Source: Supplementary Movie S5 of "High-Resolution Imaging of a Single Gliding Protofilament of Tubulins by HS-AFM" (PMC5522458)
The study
The authors use high-speed atomic force microscopy (HS-AFM) to film in vitro gliding assays, in which surface-bound kinesin motors move microtubules using ATP, at finer resolution than light microscopy allows. There are no cells: tubulin is from pig brain, and the kinesin is a biotinylated human construct (residues 1-465).

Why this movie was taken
To watch paclitaxel-stabilised microtubules on the second of two lipid surfaces tested. Mica carries a DOPC/DOPS/biotin-cap DOPE bilayer, covered by a uniform layer of streptavidin crystals that holds the kinesin. Imaging is in buffer with 2 mM ATP. Nothing is fluorescent: a scanning tip maps surface topography, and brighter orange to white should mean taller (no colour scale is given). Microtubules are filaments about 23-25 nm high. Single panel; scan area 1000 × 500 nm (about 2.8 nm per pixel); observation period 75 s over 280 frames, so about 0.27 s per frame if evenly spaced. No clock or scale bar is visible in the two frames checked.

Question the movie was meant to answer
How do the filaments on this surface behave over time, in position, direction and shape?

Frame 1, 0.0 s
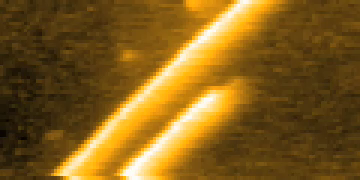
Two paclitaxel-stabilised microtubules lie nearly parallel on the kinesin surface, roughly 0.1 µm apart. One spans the field, while the other ends inside it, giving a landmark for any sliding along its axis. Each is a hollow tube of αβ-tubulin that paclitaxel keeps from depolymerising, so a moving end should mean transport rather than growth or shrinkage.

Biotin on the kinesin tethers it to streptavidin crystals on the lipid bilayer, leaving the motor heads free to bind tubulin. Kinesin-1 is known to step 8 nm per ATP toward the plus end; with the motor anchored, the microtubule glides minus end first. Neither filament's polarity can be read here. With 2 mM ATP the motors should be near saturation, and fluorescence assays typically report gliding at several hundred nanometres per second, enough to cross this field within seconds. The experiment asks whether the filaments glide, turn or bend on this surface.

Both filaments are straight over the visible length, as expected for such stiff polymers, with no sign of buckling. Their apparent width far exceeds 25 nm because of the tip's shape. Low bumps nearby could be kinesin or loose protein, but individual motors are not identifiable. One frame cannot show whether the filaments are moving.

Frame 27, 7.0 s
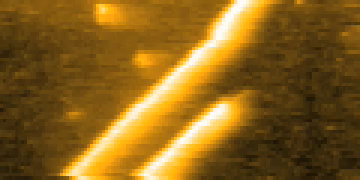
The shorter microtubule is gliding along its own axis with its visible end leading. The scan area was shifted during this interval, so the surface bumps are the reference. Against them, the end advances about 0.2 µm in 7 s, roughly 30 nm/s, without turning. Elongation is unlikely in a stabilised filament with no added tubulin mentioned, though the trailing end is out of view. If surface-held kinesin-1 is walking toward the plus end, the leading tip is the minus end, giving the polarity that the first frame could not. That end is not cut square: a low lip a few tens of nanometres long shows on one flank in several images from about 4 s, as if part of the tube wall reaches further than the rest.

This is about ten-fold slower than I suggested earlier. Drag from inactive motors or contact with the tip could explain it, but that is a guess.

The longer microtubule keeps its track beside the bumps; sliding along its axis cannot be judged without an end. Its upper segment looks kinked at 4.6 s and again now, but the bump at that level is displaced sideways by nearly the same amount, so the scan moved partway through the image and the filament itself stays straight.

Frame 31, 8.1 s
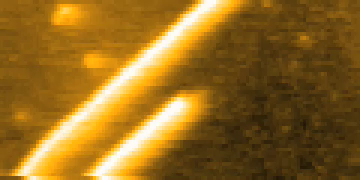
The shorter microtubule probably continues its slow axial glide, with the same end leading. Measured against the nearby surface bumps, that end advances only about 10-30 nm in 1.1 s, close to the measurement error but compatible with the earlier rate of roughly 30 nm/s. At 8 nm per kinesin step, that is only a few steps. The filament neither turns nor detaches, so whatever contacts hold it keep it on its track. Most of its apparent displacement belongs to the surface too, because the scan area is still being moved.

The longer microtubule is not convincingly bending. Its upper segment looks kinked at 7.0 and 7.8 s but straighter at 7.3, 7.5 and 8.1 s, and the uppermost bump shifts sideways relative to the others in the kinked frames, as expected if the scan moves partway through an image. Without a visible end, its axial gliding remains unresolved.

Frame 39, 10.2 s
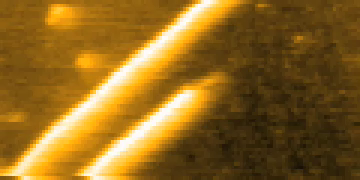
The shorter microtubule keeps gliding and now exposes a longer stretch of its incomplete leading end. Against the surface bumps, the tall part of its end advances about 50 nm in 2.1 s, close to 25 nm/s, so the earlier slow transport persists. The low lip on one flank, short and intermittent until now and barely present at 8.1 s, is clear again at 8.3 s and reaches several tens of nanometres ahead of the tall tube by 10.2 s, pointing roughly along the axis.

Its low height suggests a few protofilaments, an open sheet of wall rather than a closed tube; paclitaxel-stabilised microtubules are known to carry slightly frayed ends (PMC5175155). Its tip outpaces the tall end, so gliding alone does not explain the lengthening. The scanning tip or strain from bound motors may be stripping or flattening the rest of the wall, but this is a guess. Growth remains unlikely, though attached protein debris is possible.

The longer microtubule holds its track and looks essentially straight.

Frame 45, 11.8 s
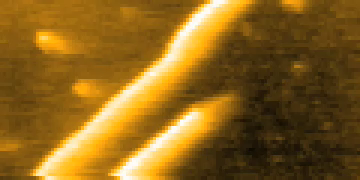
The shorter microtubule keeps gliding, carrying its incomplete leading end as part of the filament. Against the surface bumps, the tall end advances about 30 nm in 1.6 s, near 20 nm/s, without turning. That is only about four kinesin steps' worth of travel, so the motors are probably working against a load, or being held back by inactive neighbours, rather than running freely on 2 mM ATP.

The low extension advances by a similar amount and stays several tens of nanometres long. The faster lengthening seen before 10.2 s has therefore slowed or stopped. Moving along with the tube favours an attached partial wall, such as a few protofilaments, over debris fixed to the surface, though debris stuck to the filament would look the same.

The longer microtubule keeps its track and its spacing from its neighbour. Its kink now is probably not bending: the bump beside it is skewed too, as when the scan shifts mid-image. Both filaments also appeared kinked at the same level at 10.5 s and were straight by 10.8 s.

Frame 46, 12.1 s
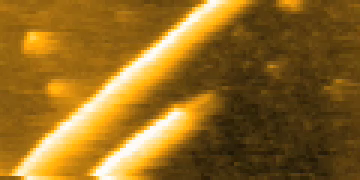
The longer microtubule is a stiff, essentially straight rod: the kink beside the middle of its length at 11.8 s is gone 0.3 s later. Surface bumps at that level and below shift about 60-70 nm between the two images, while those near the top shift only 10-30 nm, and the filament shifts with them row by row. The kink was therefore the scan moving mid-image, as suspected, not motors bending the tube. Its apparent sideways move has the same origin, so it keeps its track, and axial gliding is still unreadable without an end.

The shorter microtubule keeps its heading. Its leading end gains perhaps 10-20 nm on the nearest bump, close to the measurement error. The earlier rate predicts about 5-8 nm, roughly one kinesin step, so this neither shows nor excludes a change of speed. The low extension stays attached with little change in length, still fitting a partial wall carried by the tube.

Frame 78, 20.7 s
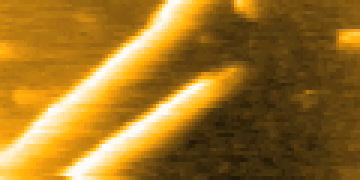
Kinesin transport of the shorter microtubule continues at a nearly steady, slow pace. Against the surface bumps, its tall end advances about 0.19 µm in 8.6 s, near 22 nm/s, and stays on its axis without turning. That equals roughly 23 kinesin steps, under three per second, with no clear pause or run. A persistent load or steady resistance fits better than intermittent sticking, though brief stalls could be missed.

The low extension travels about as far as the tall tube, which strengthens the case that it is part of the filament, probably a partial wall. It looks shorter around 16-18 s and about 0.1 µm long again now, but its tip has reached a small surface bump that may add to its apparent length. The bump does not deflect it. There is no sign that wall loss is progressing.

The longer microtubule keeps its track. Its upper kink coincides with extra displacement of the bump beside it, so it is probably a scan shift, not bending.

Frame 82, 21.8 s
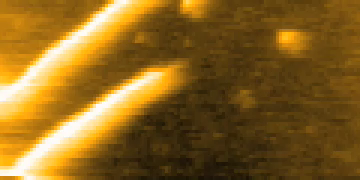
The shorter microtubule probably keeps gliding slowly along its axis, while its leading end becomes blunter. Against the nearby bumps, the tip of the low extension gains about 20 nm in 1.1 s, matching the earlier pace of two to three kinesin steps per second. The tall tube gains about 40-50 nm, so the exposed extension shortens from roughly 100 to 65 nm and loses its thin, one-sided look from 21.2 s onward.

This weakens the idea of progressive wall stripping. A flattened partial wall may be rising or closing toward a tube, or the scanning tip may be pressing it differently. Because the extension also shortened and recovered earlier, this may be a fluctuation rather than lasting repair, and scan movement adds some uncertainty.

The longer microtubule keeps its track, and its upper kink is gone by 21.0 s, supporting a scan shift. Both filaments now look slightly bowed and flattened where they leave the field, so this shared shape is probably scan distortion, not motor-driven bending.

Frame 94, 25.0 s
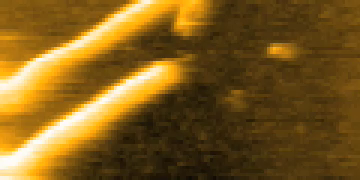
Kinesin moves the shorter microtubule along the same line in a halting way. Against the surface bumps, its tall end gains no more than about 10 nm between 21.8 and 23.4 s, then moves on at about 30 nm/s or faster, covering roughly 30 nm by 24.5 s. The average, near 15 nm/s or two kinesin steps per second, therefore hides a near-stall followed by renewed travel. This is the first pause clear of the measurement error. It fits motors held back for a moment by some contact, such as an inactive neighbour, which then lets go, though that is a guess. The filament neither turns nor detaches.

The leading end has not been lastingly repaired. It is blunt at 22.3-22.8 s, but the low, one-sided extension is clear again from 23.4 to 24.5 s, on the same flank as when it first appeared. That supports a persistent partial wall whose exposed shape fluctuates, perhaps as its protofilaments flex or the tip presses them. Its thinning at 25.0 s is unreliable, because the scan moved mid-image and squashed a nearby bump.

The longer microtubule's new bend lies at the level of that squashed bump, so it is probably distortion too. Its axial gliding remains unreadable.

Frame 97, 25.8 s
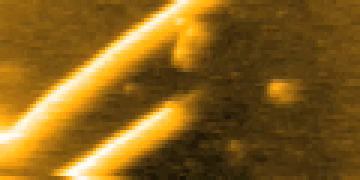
The shorter microtubule holds its line and probably keeps gliding, though 0.8 s is too short to measure its pace. Against the surface bumps, its leading end gains perhaps 10-25 nm. The earlier rate of two to three kinesin steps per second predicts about 12-18 nm, so this neither shows nor excludes a change, and the scan is still moving.

The low, one-sided extension is clear at 25.3 s and remains on the same flank at 25.8 s, with the squashed bump rounded again. This confirms that its thinning at 25.0 s was distortion, not loss of the partial wall.

Neither filament is convincingly bending. The shorter one looks bent near its end at 25.5 s, but the two bumps spanning that level are also drawn closer together, and both recover by 25.8 s. The longer microtubule's 25.0 s kink disappears too. Its remaining flattening stays at the field edge as different parts of the filament pass there, favouring scan distortion over a fixed curve or motor-driven buckling.

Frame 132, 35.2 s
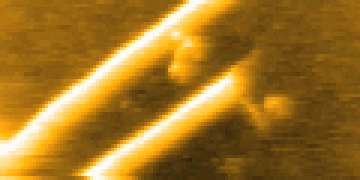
Kinesin keeps driving the shorter microtubule straight ahead, now in runs and pauses, while its incomplete leading end splays apart. Against the surface bumps, the tall end advances about 0.21 µm in 9.4 s. The average is near 22 nm/s, but runs at about 35 nm/s, near four kinesin steps per second, alternate with near-stalls around 28-29.5, 31.5-32.5 and 34-35 s. Steady drag alone would not do this; contacts that catch and release would.

The low extension leans off axis at 27-29 s, then curves toward the isolated bump ahead and reaches it by about 30.9 s. From about 32 s the end is forked: a short piece still points along the axis, while a thin strand roughly 0.1 µm long bends aside. The strand's tip creeps round the bump until about 33 s and then stays there as the tube advances, so the strand ends up pointing sideways and backward. From about 34 s its inner end also stays in place along the tube's flank while the tall tip moves on, so it may already be coming loose. This suggests one or a few protofilaments drawn onto a different heading by motors of their own, or caught on the surface. In fluorescence gliding assays, frayed leading ends are proposed to unzip when separate kinesins bind their different parts (PMC5175155). Natural outward curling or attached debris remains possible.

The longer microtubule keeps its track.

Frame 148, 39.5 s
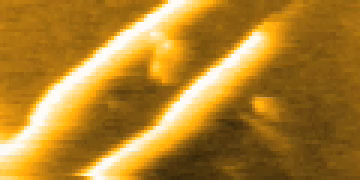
Kinesin now drives the shorter microtubule without pauses, while the side strand of its frayed end comes away and sets off on its own. Against the bumps, the tall end advances about 0.17 µm in 4.3 s, near 40 nm/s or five kinesin steps per second, almost double the recent average but close to its earlier runs, on the same axis.

The strand's inner end still nears the flank at 36-37 s, but by about 39 s a clear gap separates them, so it has snapped off or detached. It is not simply left behind: from about 37 s it slides lengthwise past the isolated bump, away from the tube, covering about 40 nm by 39.5 s at 20 nm/s, while a small bump nearby stays put. Its outer tip leads. That tip came from the tube's leading end, so the fragment keeps the polarity expected if surface kinesins push tubulin minus end first. Fragments split from microtubules are known to stay mobile on kinesin, and their lower speed than the parent's may help them break off (PMC5175155). Losing a tether may have spared the tube its pauses, but it also paused before the strand formed.

The axial extension travels with the tube and now reaches up to about 0.1 µm ahead, so part of the wall remains attached.

The longer microtubule keeps its track; both filaments' kinks at 39.5 s coincide with shifted bumps, indicating scan movement rather than bending.

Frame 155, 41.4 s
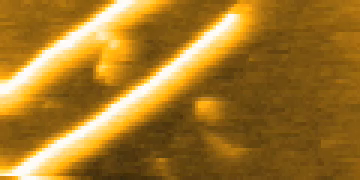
Kinesin keeps the shorter microtubule in its faster phase, moving straight along the same axis. Against the surface bumps, its tall end advances about 75-85 nm between 39.8 and 41.4 s, near 45-50 nm/s or about six kinesin steps per second. The uninterrupted travel seen by 39.5 s therefore persists after the tube separated from the side strand. That fits reduced resistance, though it does not show that losing the strand was the cause.

The strand glides as well, lengthwise and outer tip first. It moves a further 55-60 nm past the isolated bump in 1.9 s, near 30 nm/s, so the gap to the tube widens from both sides. Its heading lies across the tube's, and oblique to the scan lines, which makes surface kinesins acting on the fragment likelier than sweeping by the tip. It looks fairly straight at 39.5 s, but hooked at its outer end by 41.1-41.4 s. A freed protofilament could curl this way, or its leading tip could be turning as new motors bind it. The axial extension is leaving the field, so its length is no longer measurable.

The longer microtubule keeps its track; kinks in both filaments at 39.5 and 41.1 s vanish by the next image, supporting scan movement.

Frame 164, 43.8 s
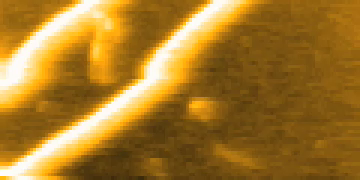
Kinesin carries the shorter microtubule's leading end out of view while the filament stays on its straight path. Against the isolated bump, the tall end advances about 65 nm between 41.4 and 43.0 s, near 40 nm/s or five kinesin steps per second, so the faster phase persists. By 43.5 s no end remains visible, and further axial gliding cannot be read from either filament. The shaft shows no turning or detachment.

The separated strand keeps gliding away from tube and bump. It travels another 50-60 nm, near 25 nm/s, with its outer tip still leading, while the small bumps on either side keep their spacing. Its hook is gone by 41.9 s, and over the interval the whole strand swings by roughly 15-20° toward the scan lines as it moves. The earlier hook may therefore have been its tip turning first, with the rest following, rather than a relaxation into a stable natural curve. A fragment of few protofilaments would be flexible enough for its motors to steer it.

The sharp kinks at 43.8 s appear in both microtubules at the same level, where the cluster between them is also distorted, indicating scan movement rather than motor-driven buckling. The longer filament keeps its track.

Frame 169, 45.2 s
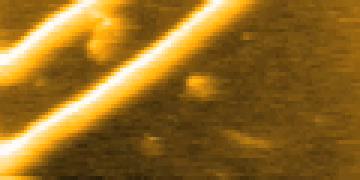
The separated strand finishes its glide and comes to rest. It moves about 40 nm farther along its own length until about 45 s, then stops, still a fairly straight piece just over 0.1 µm long that neither shrinks nor curls further. The small bumps beside it hold their positions, so both the travel and the halt are real. The motors carrying it may have met an inactive neighbour or another surface contact, or it may have run onto a patch with few working motors; the images cannot tell these apart.

Both microtubules remain stiff, straight rods held on their tracks, and kinesin did not visibly bend or turn either one. The sharp kinks at 43.8 s vanish from both by 44.1 s, when the stretched cluster between them becomes compact again, confirming scan movement rather than buckling. The shorter filament keeps its distance from the isolated bump, so its bound motors still prevent sideways drift.

At its last measured pace of about 40 nm/s, it would slide roughly 55 nm in these 1.4 s, but its uniform shaft, with no end or tubulin lattice resolved, would look the same whether it moved or stalled.

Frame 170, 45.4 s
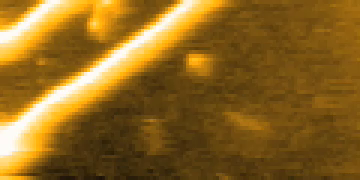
Neither microtubule visibly moved or bent in this single-image interval, and both remain held on their tracks. The whole surface shifts by about 60 nm along with both filaments and the cluster between them. Measured against the isolated bump, the shorter filament keeps the same sideways distance, so its contacts with the surface still prevent lateral drift. At its last measured pace it would slide only about 10 nm, roughly one kinesin step, and its featureless shaft could not reveal that.

The shorter filament's lower stretch looks thicker and more steeply angled, but the small bump at that level is stretched as well. The scan was therefore probably still moving mid-image, which explains the shape better than motor-driven buckling or a swollen tube wall.

The separated strand persists with little change in length. Its slightly steeper tilt and 15-20 nm greater distance from the bump fit the same stretching, so they are not evidence of curling or drift.

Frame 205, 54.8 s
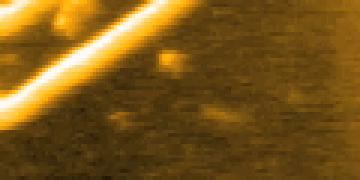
Kinesin, or whatever else binds the shorter microtubule, holds it firmly on a straight track: its sideways distance from the isolated bump changes by no more than about 10 nm over 9.4 s. Once the scan area is nearly steady, from 48.7 s on, the filament neither wobbles nor bends. The thick, steep lower stretch seen at 45.4 s is gone by 47.0 s, along with the stretching of the small bump at that level, confirming scan distortion.

Axial motion remains hidden. At the last measured pace, about 40 nm/s, the filament would slide nearly 0.4 µm here, yet no trailing end enters the field. Either it extends well beyond view or it has slowed; a uniform shaft cannot distinguish these. The longer microtubule also keeps its track.

The separated strand has stalled. After creeping 10-20 nm until about 47 s, it holds position, orientation and a length just over 0.1 µm for the rest of the interval, in contrast to its earlier glide at 20-30 nm/s. ATP is still present, so the likelier reasons are that the few motors beneath it are inactive or opposed, or that another contact pins it. If it is a protofilament fragment, it does not visibly disassemble over this interval, possibly because paclitaxel still stabilises it.

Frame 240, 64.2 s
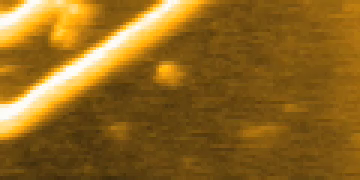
The separated strand, probably a protofilament fragment, starts gliding again, so its stall was only temporary. It stays just over 0.1 µm long but moves about 0.1 µm farther from the isolated bump, while the neighbouring small bumps keep their spacing. It is still until about 57 s, then moves at about 15 nm/s, reaches about 25 nm/s between 59.4 and 62 s, and slows again to under 10 nm/s. It also rotates by roughly 20-30°, tilting toward the microtubules' orientation.

Surface kinesins are the likelier movers. The strand travels along its own length with the same end leading as before the stall and at a similar speed, and kinesin is known to walk on a single protofilament (PMC3416812). Its path now lies mostly along the scan lines, so the tip could be helping to sweep it, but its earlier glide ran obliquely to them. Stop-and-go motion is expected when only one or a few motors engage so short a piece.

Both microtubules keep their tracks without bending; the shared flattening at the field edge remains probable scan distortion. The shorter one shows no trailing end, so its axial gliding is still unreadable.

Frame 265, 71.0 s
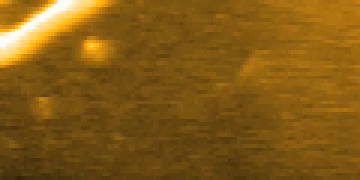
Surface-bound kinesins are the likely movers of the separated strand, which slides lengthwise like a miniature gliding filament and now reaches its highest speed. It moves only slowly until 66.4 s, then travels at roughly 50-60 nm/s (six or seven kinesin steps per second) until 68.8 s and about 40 nm/s to 71.0 s. Over the interval it covers about 0.2 µm relative to the isolated bump and rotates by a further 30-40°, its path curving to follow its new axis.

It passes a faint bump that stays in place, so this is real transport rather than scan drift. Motion along the strand's own axis and across the scan lines further weakens tip-sweeping, though the tip may still help steer it. The same end has led since the strand left the tube, as expected for motors reading a fixed tubulin polarity. A few protofilaments would offer kinesin tracks but little stiffness, so they could turn easily; fragments split from microtubules by kinesin are known to follow far more curved paths than whole tubes (PMC5175155).

The shorter microtubule keeps its straight track, its axial motion still unreadable; the longer one has almost left the shifted field.

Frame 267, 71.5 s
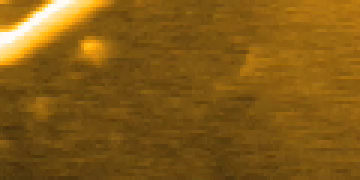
The separated strand, probably a protofilament fragment, has not measurably travelled in this half second. Against the isolated bump it shifts by about 10-15 nm, close to the measurement error. Its last pace of roughly 40 nm/s would carry it about 20 nm, or two to three kinesin steps, so continued slower gliding and a stall cannot be separated. It stands slightly more upright at 71.5 s, but that tilt is no larger than the image-to-image variation of so faint an object and does not establish further turning.

The strand's outline is also weaker and perhaps shorter than its earlier 0.1 µm. Loss of tubulin subunits is possible, but the small bump near the microtubule is blurred in the same image, so poorer tip tracking is the likelier reason.

The shorter microtubule keeps its sideways distance from the isolated bump, still held on its track, with its axial motion hidden by the lack of a visible end.

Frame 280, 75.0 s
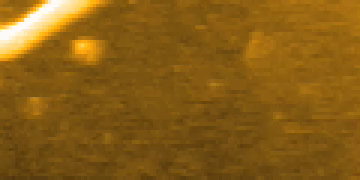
Kinesins probably still carry the separated strand, but more slowly. Against bumps that keep their spacing, it moves about 50 nm in 3.5 s, near 15 nm/s or two motor steps per second. The motion is mainly along the strand's length in the same direction as before, with no clear further turning, which favours motor transport over random wobble. Its pace within the interval is uncertain: one of the larger advances falls in the final 0.5 s, when its outline is blurred. A few engaged motors or surface contacts could explain the slowing.

The strand is clear again at 72.0 and 74.5 s, still roughly 70-90 nm long, so its weakness at 71.5 s was poor tip tracking rather than tubulin loss.

The shorter microtubule keeps its track, its bend at the field edge unchanged and probably scan distortion. Its axial gliding remains unreadable, so the movie ends with visible transport only in the fragment, not evidence that the tube has stopped.

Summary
Surface-held kinesin most likely drives the shorter paclitaxel-stabilised microtubule along its own axis. Streptavidin on the lipid bilayer anchors the motors, so their ATP-powered stepping should push the tube minus end first. Against surface bumps, its leading end advances roughly 1.1-1.2 µm in 43 s. It moves at 20-30 nm/s until about 21 s, then in runs near 35 nm/s broken by near-stalls until 35 s, then without pauses at 40-50 nm/s until it leaves view by 43.5 s. Its path stays nearly straight.

The leading end is incomplete. A low one-sided lip, probably part of the tube wall, shows from about 4 s, lengthens by 10.2 s and travels with the tube. It forks at about 32 s, when a thin strand bends aside beside the isolated bump. By 39 s the strand has separated. It then glides by itself, lengthwise and outer tip first: about 0.2 µm at 20-30 nm/s from 37 to 45 s, a stall until about 57 s, then renewed travel that turns through a large angle and peaks at 50-60 nm/s at 66-69 s before slowing.

The longer microtubule keeps its track, but without a visible end its gliding cannot be judged.

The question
Partly answered. The shorter filament changes position by slow axial gliding with pauses, shown by its end against the bumps from 0 to 43 s. Its direction barely changes: it turns by no more than a few degrees from its neighbour and shifts sideways by a few tens of nanometres at most. Its shaft shows no convincing bending, since kinks such as those at 7.0, 11.8, 39.5 and 43.8 s coincide with displaced or distorted bumps. Its end does change shape, extending by 10.2 s, splaying at 32-35 s and losing a strand by 39 s. That strand is a second moving filament: it changes position, direction and speed, with its outer end leading throughout.

After 43.5 s, axial motion is unreadable in both microtubules. With one measurable tube, a moved scan area and no ATP-free control, this movie alone cannot establish typical behaviour. In a wider companion movie of this surface (Movie S3), microtubules glide at about 35-40 nm/s and also curve, so the slow pace is not peculiar to this tube.

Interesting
First, the leading end splits while gliding. Frayed leading ends are proposed to unzip when separate kinesins bind their different parts (PMC5175155), and this movie fits that. I am confident that a strand separates, less so of how many protofilaments it holds. Varying tip force, kinesin density and ATP, with electron microscopy of the ends, would separate motor damage from tip damage and pre-existing defects.

Second, the freed strand glides on its own almost as soon as it leaves the tube, stalls for about 12 s and starts again. Keeping the same end in front through stall and turn fits kinesin reading a fixed polarity, and kinesin can walk on a single protofilament (PMC3416812). I am fairly confident, though the tip could assist. Repeating this without ATP, and with the scan direction rotated, would test it.

Third, the tube's pauses end at about the time the strand comes away, which nearly doubles its average speed, yet its speed then is little above its earlier runs. Losing a tether is possible, but one coincidence is weak evidence, and the tube also stalled at 22-23 s, before the strand formed. Varying the fraction of inactive motors, and measuring speed by fluorescence with and without scanning, would test drag from motors or tip.

